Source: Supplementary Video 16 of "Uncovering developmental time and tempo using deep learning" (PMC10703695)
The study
The authors train a neural network (a Twin Network) on images of normally developing zebrafish embryos. It scores how alike two embryo images are, and they use it to study developmental stage, tempo and deviation from normal development.

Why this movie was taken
It is one of a series comparing untreated embryos with embryos in which BMP signalling is reduced to different degrees. Here the embryos were treated with a small-molecule BMP inhibitor and belong to severity class C4 (classes run from C2, mildest, to C5, strongest). Left: plot of mean cosine similarity between the groups (shading, s.d.) against acquisition time in minutes; the whole curve is drawn from the start and a moving red dashed line marks the current time. Middle: one untreated embryo. Right: one –BMP (C4) embryo. Greyscale images, no fluorescent marker. n = 44 per group. Filmed from 2.0 to 26.0 hours postfertilization (24 h), stated interval 2 min. Scale bars 500 µm.

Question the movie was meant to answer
Does the form of a BMP-inhibited embryo differ from that of an untreated one over the first day, and if so, when and how?

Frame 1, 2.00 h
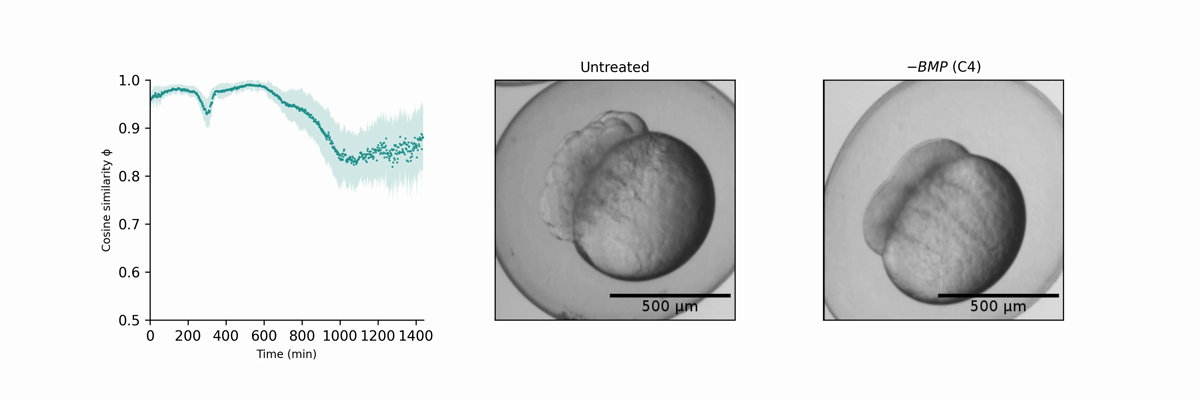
Both zebrafish embryos are in cleavage, with a cap of blastomeres dividing on top of a single large yolk cell inside the chorion. Maternal RNAs and proteins run these fast, nearly synchronous divisions, and in zebrafish the embryo's own genome switches on broadly only at about 3 h. BMP ligands such as Bmp2b and Bmp7 then signal through Smad1/5, while Chordin and other antagonists from the dorsal organizer restrain them. The resulting gradient, high ventrally, specifies ventral epidermis, blood and much of the tail. The inhibitor, which probably blocks the BMP type I receptors, should therefore expand dorsal fates such as neural tissue and somites at the expense of ventral ones. C4 is a strong dorsalization in which a head and eyes still form but the posterior body twists up above the yolk (PMC5658070).

The untreated cap has a scalloped edge of many rounded blastomeres, whereas the treated cap is smoother and two-lobed, as if built from fewer, larger cells. The treated embryo is probably at an earlier cleavage stage, through later fertilization or slower division; cycle phase and viewing angle may add to the difference. I would not credit this to lost BMP signalling, because patterning has not begun. In the same series an embryo mutant for bmp2b, which received no inhibitor, also starts with larger blastomeres than this untreated one. Across the groups, mean similarity is already about 0.96, so the embryos begin largely alike.

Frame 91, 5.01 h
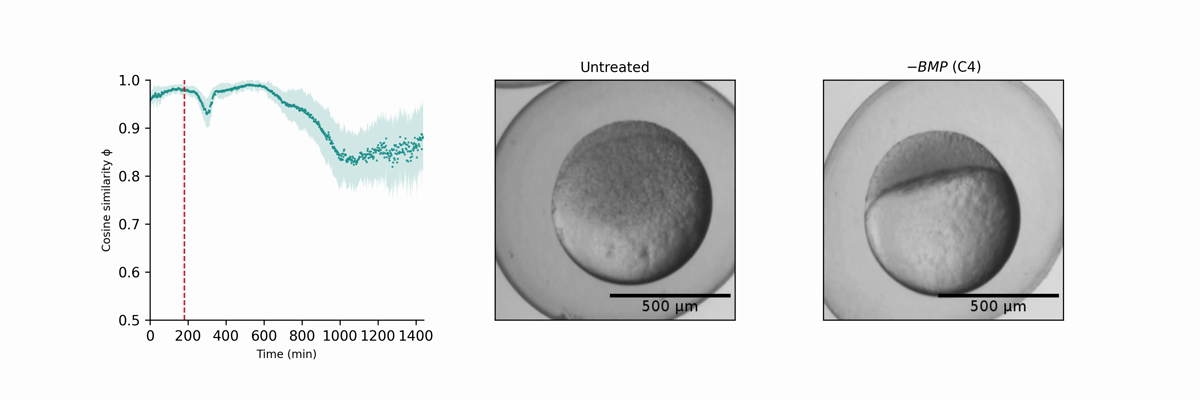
Both embryos pass from cleavage through blastula: division without growth turns large blastomeres into a fine-grained blastoderm, which then flattens onto the yolk. In each, the notch between cap and yolk disappears and the outline becomes nearly spherical. By 5.01 h the untreated blastoderm seems to reach well down the yolk, as expected when epiboly begins by radial intercalation of deep cells, although the embryo has also tilted, exaggerating the spread. The treated blastoderm is still a cap with a clear yolk boundary.

The lag seen at the start persists. At 2.3 h only a few large blastomeres span the treated cap, and not until about 2.8 h does it gain the scalloped outline the untreated cap already had at 2.00 h, so it runs at least about three quarters of an hour behind. Slightly later fertilization or slower development would explain this better than BMP loss. Mean group similarity rises to about 0.98, so no dorsalized form is detectable yet. BMP signalling may already be reduced, but its effects on cell fate have not become shape.

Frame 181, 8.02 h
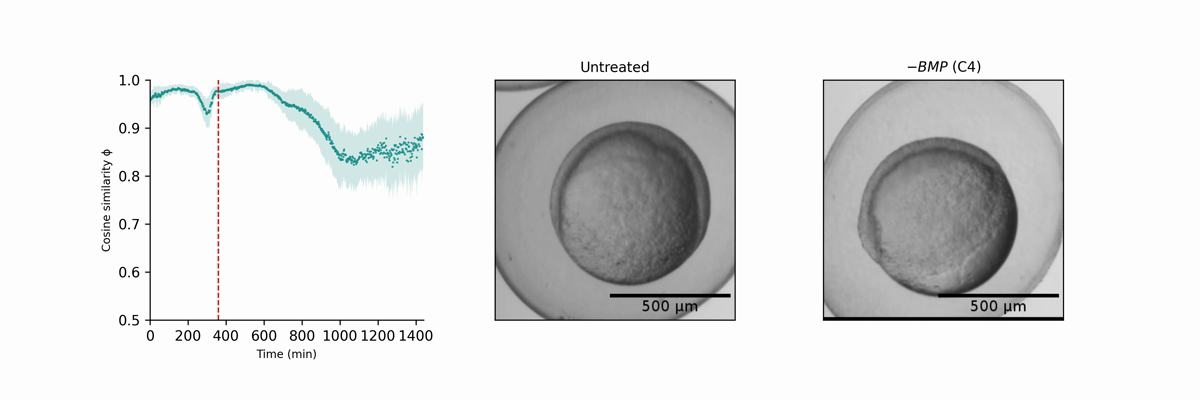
Both embryos are now in epiboly and entering gastrulation: the blastoderm thins and spreads over the yolk, probably by radial intercalation and by pulling from the yolk syncytial layer. In the treated embryo the flat yolk boundary becomes ragged at about 5.4 h, then arches upward as the yolk domes. The blastoderm then spreads at a tilt: by 8.02 h its edge, with a thickened margin, lies below the equator on one flank but still above it on the other, so only about half the yolk is covered. The untreated embryo already shows a thickened rim by about 6.4 h, probably the germ ring, where Nodal-induced mesendoderm turns inward. It is first seen from nearer the animal pole, but by 8.02 h its edge is below the equator on both flanks.

The treated embryo therefore follows the same sequence later, supporting the earlier lag. Mean similarity dips to about 0.93 near 7.0 h and recovers to about 0.98. That transience suggests mismatched timing at a rapid transition rather than lasting dorsalization. In the same series the untreated group shows a shallower dip at about this time against Shh-inhibited embryos too, so it is not peculiar to BMP loss. BMP loss is probably already altering ventral fates, but no dorsalized form is evident here.

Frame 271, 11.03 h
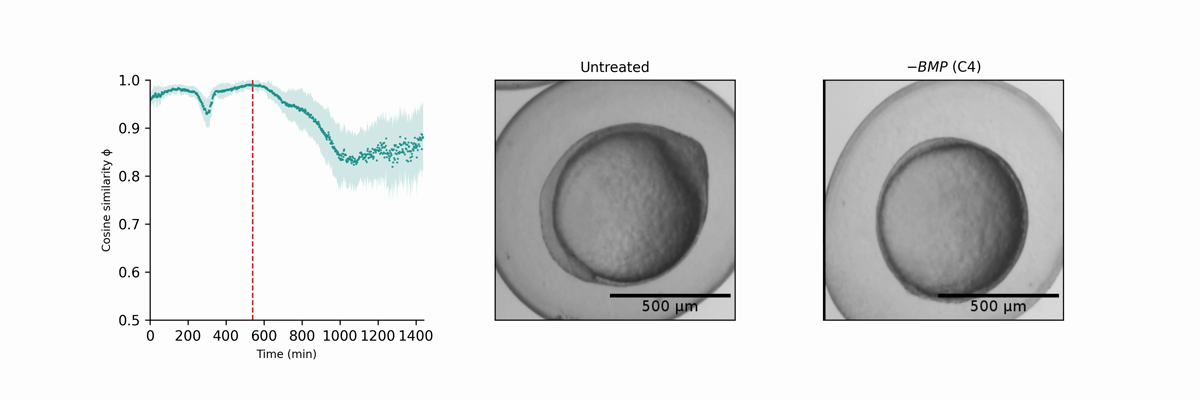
Both embryos are completing epiboly, but only the untreated one visibly begins to build up its body axis. In the treated embryo, a small step at the blastoderm edge moves down the less covered flank from 8.5 to 10.5 h and is gone by 11.03 h, so the cells have almost or fully enclosed the yolk. BMP reduction therefore does not block epiboly here, consistent with the process running largely independently of dorsoventral fate: epiboly also proceeds normally in zebrafish that lose BMP signalling through lack of Smad4 (PMC8569018).

The untreated embryo stays round until about 10.2 h, then cells pile into a bulge by 10.5 h and a second, longer thickening on the far side of the yolk by 11.03 h. The first is probably the tail bud, forming where the blastoderm closed, and the second the head end, both built by convergence and extension. The treated rim stays thin and nearly even. Altered BMP-guided convergence could cause this, but so could lag or viewing angle: mean similarity peaks near 0.99, so the groups have not diverged consistently.

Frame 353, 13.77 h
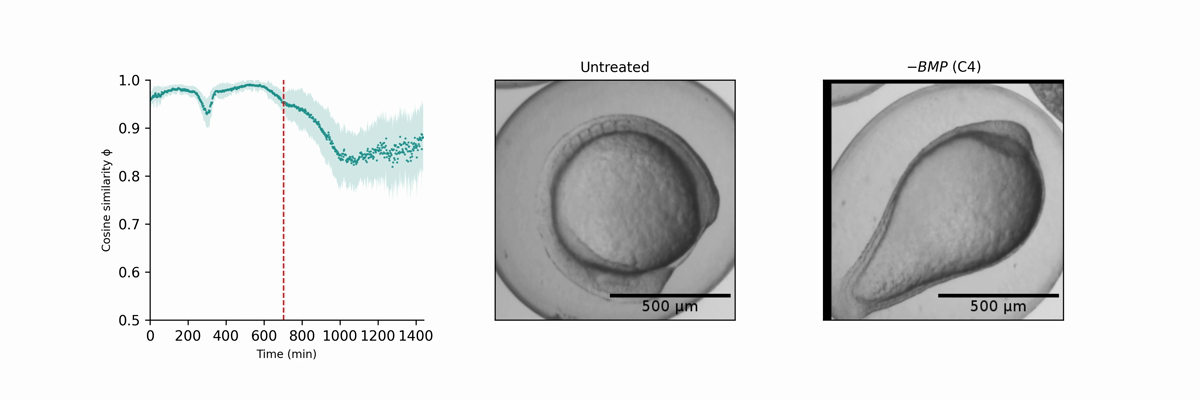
The BMP-inhibited embryo now takes on a dorsalized shape while the untreated one segments. The treated embryo forms a small nub at one end by 11.49 h, becomes oval by 11.93 h and pear-shaped by 12.86 h, and by 13.77 h tapers into a narrow neck, with a head-like thickening at the broad end. In strongly dorsalized zebrafish, somitic mesoderm expands around the flanks, and lateral cells fail to converge dorsally yet still extend along the axis; embryos that lose BMP signalling through lack of Smad4 are likewise abnormally long by the end of gastrulation, and some of their cells fail to move dorsally (PMC8569018). A band of such tissue probably squeezes the yolk lengthwise here; layered tissue flanks both sides of the neck, though no somites are resolved.

The untreated embryo keeps a round yolk as its axis wraps it, with a row of somite boundaries clear by about 12.8 h, a tail bud at one end and a growing head lobe at the other. Since it never passes through a pear shape, delay cannot explain the difference, which points to altered morphogenesis. In the same series a bmp2b mutant that received no inhibitor is also drawn out along the axis at this time, so BMP loss itself is the likely cause. Mean similarity begins falling near 12 h, to about 0.96 now, so the divergence is group-wide.

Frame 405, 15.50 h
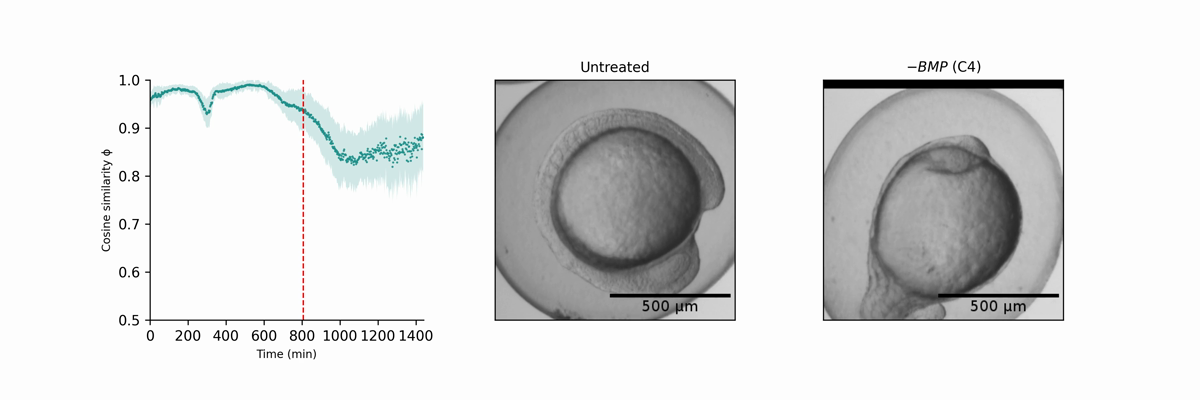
The BMP-inhibited embryo now partly reverses its pear shape: its yolk rounds up while the posterior tissue gathers into a separate tail mass. The neck still holds yolk at 14.1 h; by about 14.6 h its end is a knob, and curled contours are plain inside the knob by 15.0 h. The yolk probably retracts as the dorsalized mesodermal band closes the neck behind it, and crowded posterior tissue that cannot extend straight folds on itself. In other C4 embryos the posterior body twists up above the yolk, while fully dorsalized C5 embryos frequently lyse (PMC5658070). Here the yolk stays intact. Between about 15.2 and 15.4 h the embryo also rolls, bringing into view a blunt lobe beside the knob, perhaps the tail tip, and an oval about 200 µm long beneath the raised head tissue. Its size is close to that of the untreated optic vesicle, so it may be an eye rudiment.

The untreated axis thickens around a round yolk. Its head lobe forms a clear oval optic vesicle, and the opposite end, the tail bud, lifts into a blunt overhang. Mean similarity eases only to about 0.94, with a wider spread, so embryos probably differ in how far or how early they deform.

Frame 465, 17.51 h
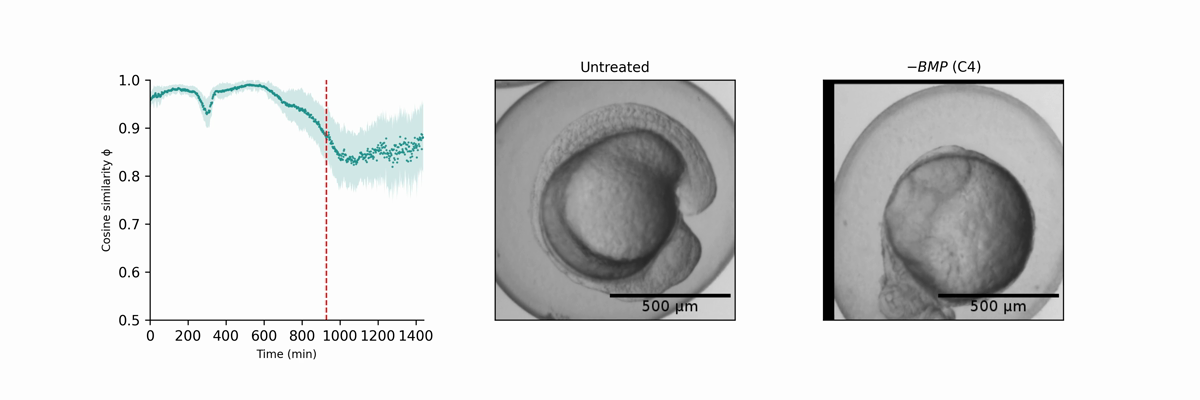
The untreated embryo is now lengthening its tail off the yolk, while the BMP-inhibited embryo gains no comparable free tail. The blunt overhang of the untreated axis becomes a curved, narrowing arm and the gap between tail and head lobe deepens, with segment texture along the trunk. From about 16.8 h the yolk also bulges under the posterior trunk, probably the start of the yolk extension. Tail-bud progenitors presumably feed this growth while surrounding tissue shapes the yolk.

In the treated embryo the yolk stays intact and round, and the posterior tissue remains a compact, folded knot at the narrow neck, so the crowding looks lasting. Its head bump seems to flatten as the neighbouring oval opens out over the yolk, best explained by slow rolling. By 17.51 h that oval, now about 265 µm long, adjoins a second, paler compartment, and borders run between them. Together they are too broad for a single eye and are probably head tissue seen face-on, which may include an eye rudiment.

Mean similarity falls faster, from about 0.94 to 0.89, probably because normal tail outgrowth now widens the difference in form.

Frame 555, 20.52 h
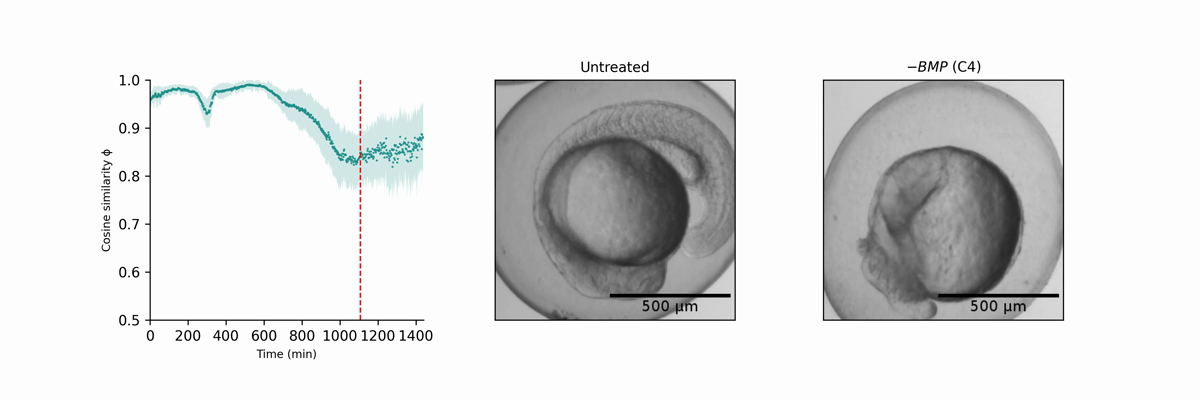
The untreated embryo starts to move in earnest as its tail lengthens, while the BMP-inhibited embryo stays compact and still. The untreated tail becomes a long, segmented arm arching clear of the yolk, and from 18.5 h a slender tongue under the posterior trunk supports the yolk extension suggested earlier. Its pose holds almost steady until a modest turn between 19.3 and 19.6 h, then changes from about 20.2 h, and by 20.4 to 20.5 h the head jumps from one side of the yolk to the other and back between views 4 minutes apart. Spontaneous coiling is the likely cause: in zebrafish it begins at around 18 h, from circuits within the spinal cord (PMC3917250), and only visible muscle action would explain jumps this large and fast.

In the treated embryo, the borders within the probable head tissue sharpen, and by 18.65 h a crease separates it from the yolk, persisting to 20.5 h. The thickening tissue may be indenting the yolk, but slow rolling could also bring its edge into profile. The posterior knot keeps its curled contour and a short rounded lobe, without an extended tail. A small dark tuft appears on its flank by about 18.1 h and becomes ruffled, perhaps cells shed where the tissue is crowded.

Mean similarity drops to about 0.84 by 18.7 h and bottoms out near 0.83 around 20 h. Its point-to-point scatter grows at about the time this embryo starts moving, so it may partly reflect changing poses.

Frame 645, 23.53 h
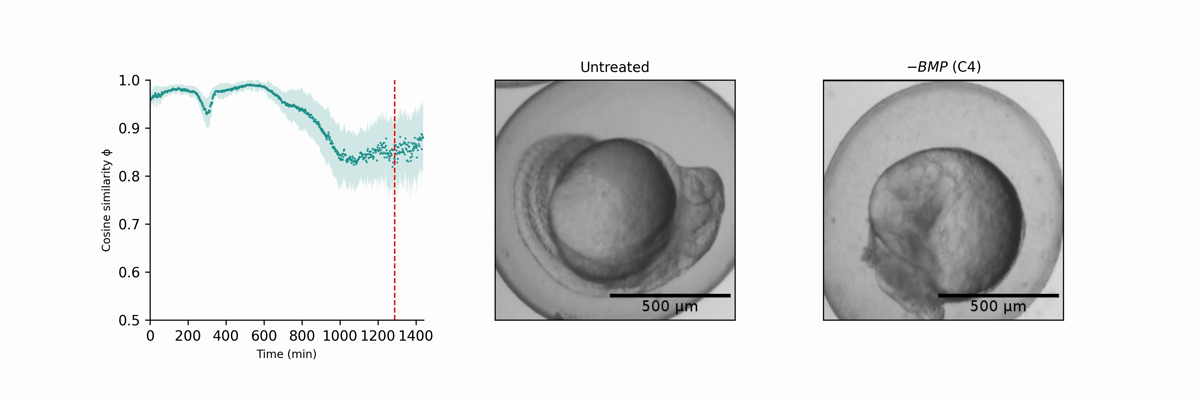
The untreated embryo keeps moving vigorously while its head organs take shape; the BMP-inhibited embryo barely changes position. The untreated embryo takes a new pose between most views, even those only 4 minutes apart, often alternating between head on one side of the yolk and head on the other. At 22.14 h its whole body is smeared, and at 22.39 h its tail is, so these views catch it in motion; this strongly supports spontaneous coiling driven by spinal motor circuits. An eye with a lens and a probable otic vesicle are clear by 22.02 h, brain folds stand out by 23.03 h, and the tail tapers and curls back toward the head.

The treated embryo keeps its orientation, and after allowing for shifts of the whole field its outline hardly changes from one view to the next. Its compact body probably has no long tail to turn it, though weak or absent muscle activity is also possible. Its posterior knot broadens without extending, and the ruffled tuft on its flank persists. The crease beside the probable head tissue softens by 23.53 h, so it was more likely an edge seen in profile than a lasting yolk indentation.

Mean similarity creeps up to about 0.85 with wide scatter. Since the treated embryo shows no recovery of form, the rise is not evidence of rescue.

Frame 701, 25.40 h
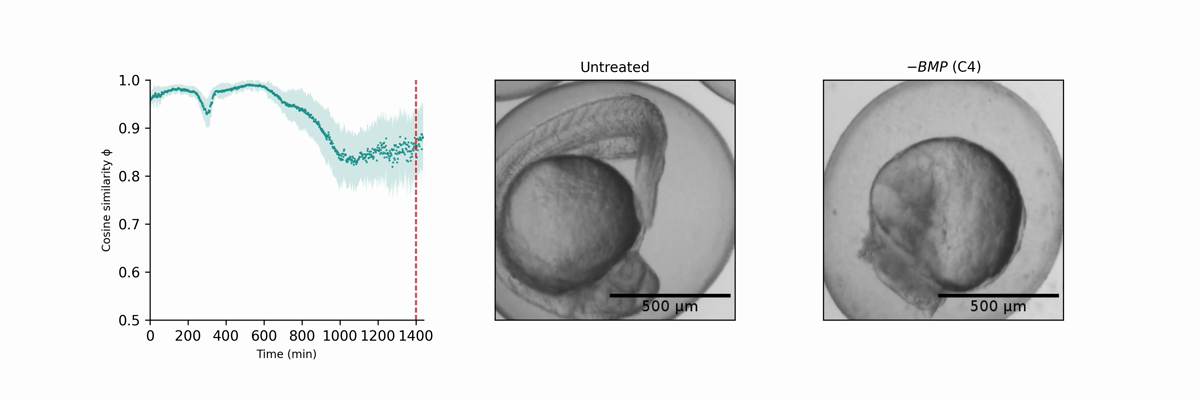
The untreated embryo now bends its tail independently of its body, strengthening the case for muscle-driven coiling. At 24.46 and 25.10 h its head and trunk lie almost alike, yet the tail passes from beside the yolk to across it; by 25.40 h it is sharply flexed at the end of the trunk. Spinal motor circuits probably drive this through the chevron-shaped myotomes, now clear along the trunk and tail. The lensed eye, otic vesicle and slender yolk extension show the normal one-day body plan.

The BMP-inhibited embryo stays almost still: its yolk remains intact, its probable head tissue hugs one side, and its posterior knot is still a short, folded wedge. Its small shifts in the field carry the chorion along, so they are not twitching. Missing tail outgrowth thus persists as the normal tail reaches the head, arguing against simple delay.

Mean similarity edges up to about 0.86 with broad scatter. Coiling untreated embryos present varied views, which probably adds scatter, but pose alone is a poor explanation for the rise: in the same series the untreated group gives no clear rise against C5 or bmp2b-mutant embryos. Milder members of the C4 group may drive it; the dorsalized form shown here has no recovery.

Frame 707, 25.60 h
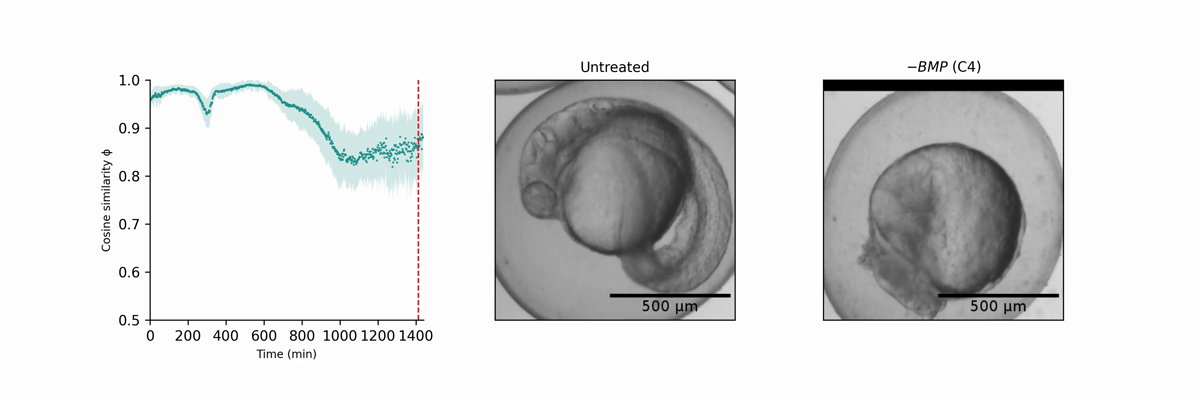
The untreated embryo now turns its whole body inside the chorion, most simply a head-first turn of more than half a circle in 12 minutes. Its head passes from below the yolk to beside it by 25.47 h, swings about a quarter turn around it by 25.50 h, and reaches the opposite side by 25.60 h. The tail goes from sharply flexed to nearly straight, then curls beneath the yolk. Repeated coils pushing against the chorion would produce such uneven turning, although frames minutes apart cannot resolve single contractions. The new view shows brain folds, the lensed eye and an otic vesicle with what look like otoliths, so the normal head is well patterned.

The BMP-inhibited embryo keeps its pose and folded posterior wedge; its small downward displacement is shared with the chorion, so it shows no comparable coiling. Its short, crowded body probably gives muscle little leverage, but motor defects remain possible. Mean similarity stays near 0.86 to 0.87, with no visible recovery of form.

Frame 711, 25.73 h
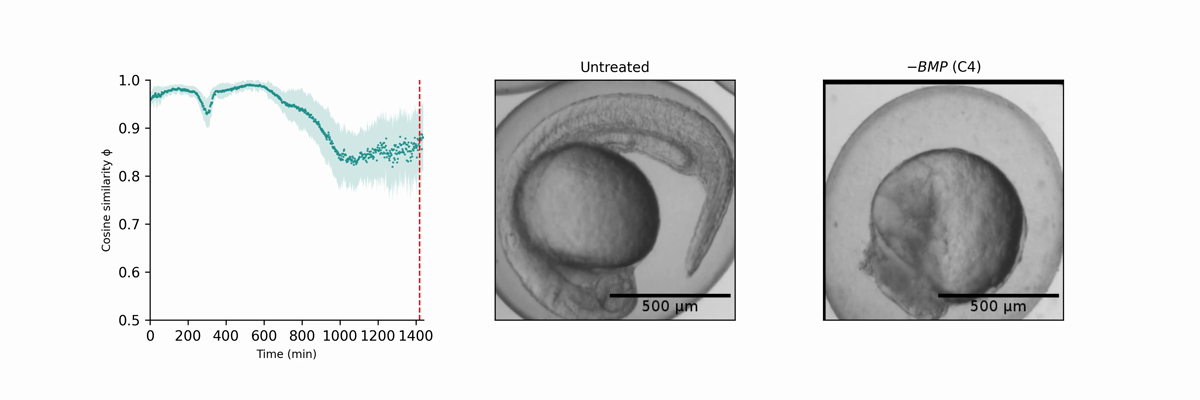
The untreated embryo keeps turning head-first inside its chorion while its tail flexes and then opens. Its head swings from beside the yolk to its lower flank within about 2 minutes, then moves more slowly to beneath the yolk by 25.73 h. At 25.63 h the tail is bent at roughly a right angle just behind the yolk extension and reaches toward the head; by 25.73 h it has swung clear of the yolk and its tapered tip is free. Alternating contraction and relaxation of the myotomes, driven by spinal motor circuits, probably produces this, although passive rolling may contribute to the slower part of the turn.

The BMP-inhibited embryo keeps its intact yolk, head tissue and folded posterior wedge in place, apart from a small shift shared with its chorion. It has no comparable free tail to bend, so its stillness cannot separate poor leverage from a motor defect. Mean similarity is near 0.87, with no visible recovery of form.

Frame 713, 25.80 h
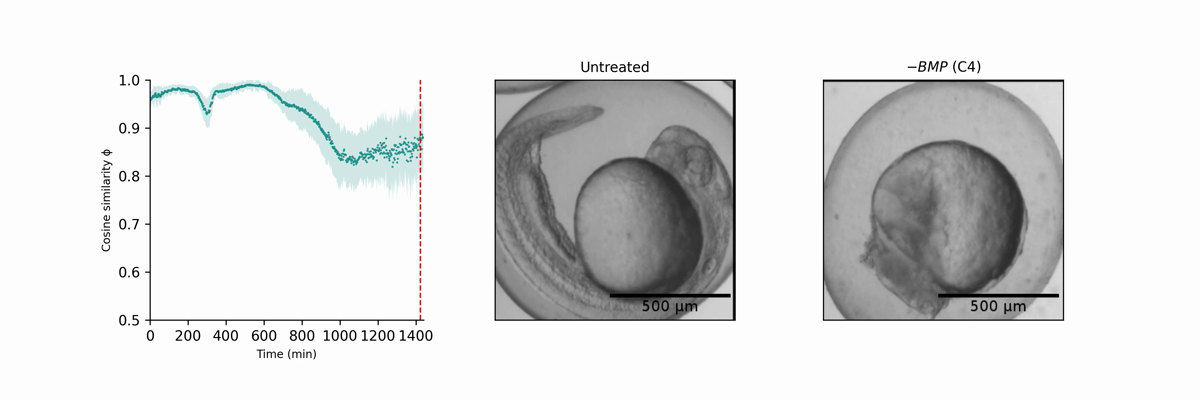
The untreated embryo makes another fast head-first turn, of about a third of a circle, then pauses. Its head travels from beneath the yolk to the opposite upper flank by 25.77 h, and the pose then changes little to 25.80 h. The same side still faces us, with lensed eye and otic vesicle in view, so the embryo turned in the plane rather than flipping over. Its tail stays bent at about a right angle behind the yolk extension before and after, so the intervening flexes are missed. In other zebrafish, spinal circuits drive coils lasting about a second, and a short bout of these pushing on the chorion probably explains a jump followed by rest better than steady passive rolling.

The BMP-inhibited embryo again shifts only with its chorion, keeping its intact yolk and short posterior wedge. Mean similarity stays near 0.86 to 0.87, so the dorsalized form persists to the end of the first day.

